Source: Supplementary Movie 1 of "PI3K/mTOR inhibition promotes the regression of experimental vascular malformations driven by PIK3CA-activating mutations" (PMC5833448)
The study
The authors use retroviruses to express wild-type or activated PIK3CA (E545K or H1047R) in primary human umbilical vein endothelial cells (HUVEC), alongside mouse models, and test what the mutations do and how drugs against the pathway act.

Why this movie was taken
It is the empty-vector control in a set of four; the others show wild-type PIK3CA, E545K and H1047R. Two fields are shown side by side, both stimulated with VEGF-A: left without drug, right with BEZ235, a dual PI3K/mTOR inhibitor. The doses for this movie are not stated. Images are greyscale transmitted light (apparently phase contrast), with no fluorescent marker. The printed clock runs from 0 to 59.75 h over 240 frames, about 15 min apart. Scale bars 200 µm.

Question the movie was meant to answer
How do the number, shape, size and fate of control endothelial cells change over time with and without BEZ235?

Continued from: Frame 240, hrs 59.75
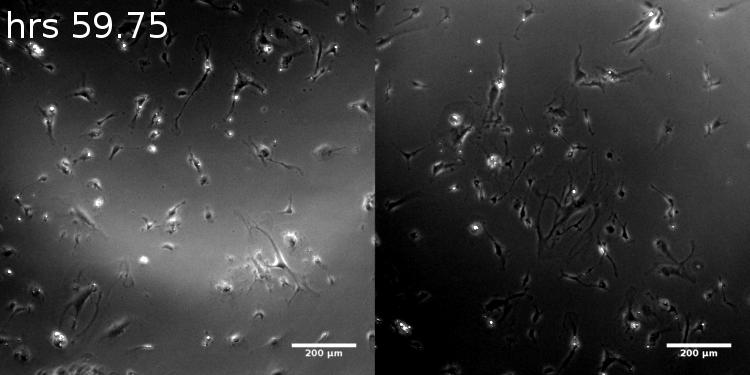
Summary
HUVEC survive and grow by anchoring to their substrate. From other work, VEGFR2-PI3K-mTOR signalling supports growth and survival, and Rac-driven fronts and myosin contraction drive crawling. At 0 h the cells were sparse and varied in size. By 3-4 h many had become crescents or long-tailed cells, often turning within 15-30 minutes as fronts advanced and rear adhesions held or released. Between about 1 and 19 h at least 18 cells were seen to divide, 11 in the untreated panel and 7 in the BEZ235 panel. Each rounded within about 15-30 minutes, usually stayed round for about an hour, and left small daughters that spread and crawled off. Numbers rose by roughly a tenth to a third by 22-30 h. After about 19 h cells still rounded up, but none of those examined gave two clear daughters. Granular or persistently round bodies, probably dying cells or remains, were prominent late on. From 26 h surviving cells were often stretched, branched or anchored for many hours, while smaller cells kept crawling. By 59.75 h living cells were still remodelling, but counts had fallen back near the starting level and the fields never approached confluence. Loss by death or departure therefore cancelled the early growth.

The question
The movie answers this for change over time and not at all for BEZ235. In both panels number rises modestly during the first day and then declines. Shape moves from compact spindles toward a mix of long, branched and rounded-granular cells. Size stays mixed, without a clear shift. Fates include division (early), repeated rounding and re-spreading, and probable death (mainly later).

Throughout the movie the lowest quarter of the BEZ235 panel, about 300 µm, shows the same cells as the top of the untreated panel, at one fixed displacement and with no time lag. Examples are the hooked cell at 4.0 h, the U-shaped cell at 8.25 h and the bright clump at 59.75 h. No such overlap was found between the two panels of the three other movies in this set. The panels here are therefore overlapping fields of one culture, probably an assembly or labelling error. Which treatment that culture received is unknown.

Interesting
1. Division is concentrated in the first 19 h and then apparently stops, although the cells remain subconfluent. Cells already committed to the cycle at the start may have finished while few new ones entered, through falling VEGF or serum factors, retroviral stress, senescence or an unrecognised drug effect. Confidence is moderate: rounded cells were screened and inspected, but a division in a crowded place could be missed. Test with FUCCI and EdU, medium renewal, uninfected cells, and verified separate wells with and without BEZ235, with phospho-Akt and phospho-S6 as checks.

2. Rounding has more than one meaning. Dividing cells cleave after about an hour, but one large cell in the BEZ235 panel apparently alternates between sphere, dome and flat sheet from 6 to 44 h without dividing, then stays round. A neighbour seems to round up against it at 46.5 h, and neither clearly re-spreads before the end. Persistent identity is probable, not certain. Swings in actomyosin contractility, failed mitosis or slow damage could explain it. Test with H2B-GFP, a myosin or RhoA reporter, a caspase reporter and annexin V.

3. A few giant, ridged or branched cells last for most or all of the movie, including one in the BEZ235 panel (0-59.75 h), and were not seen to divide. They could be senescent or polyploid. Persistence is fairly certain, the cause is not. Test with DNA content, p16/p21 and senescence-associated β-galactosidase.

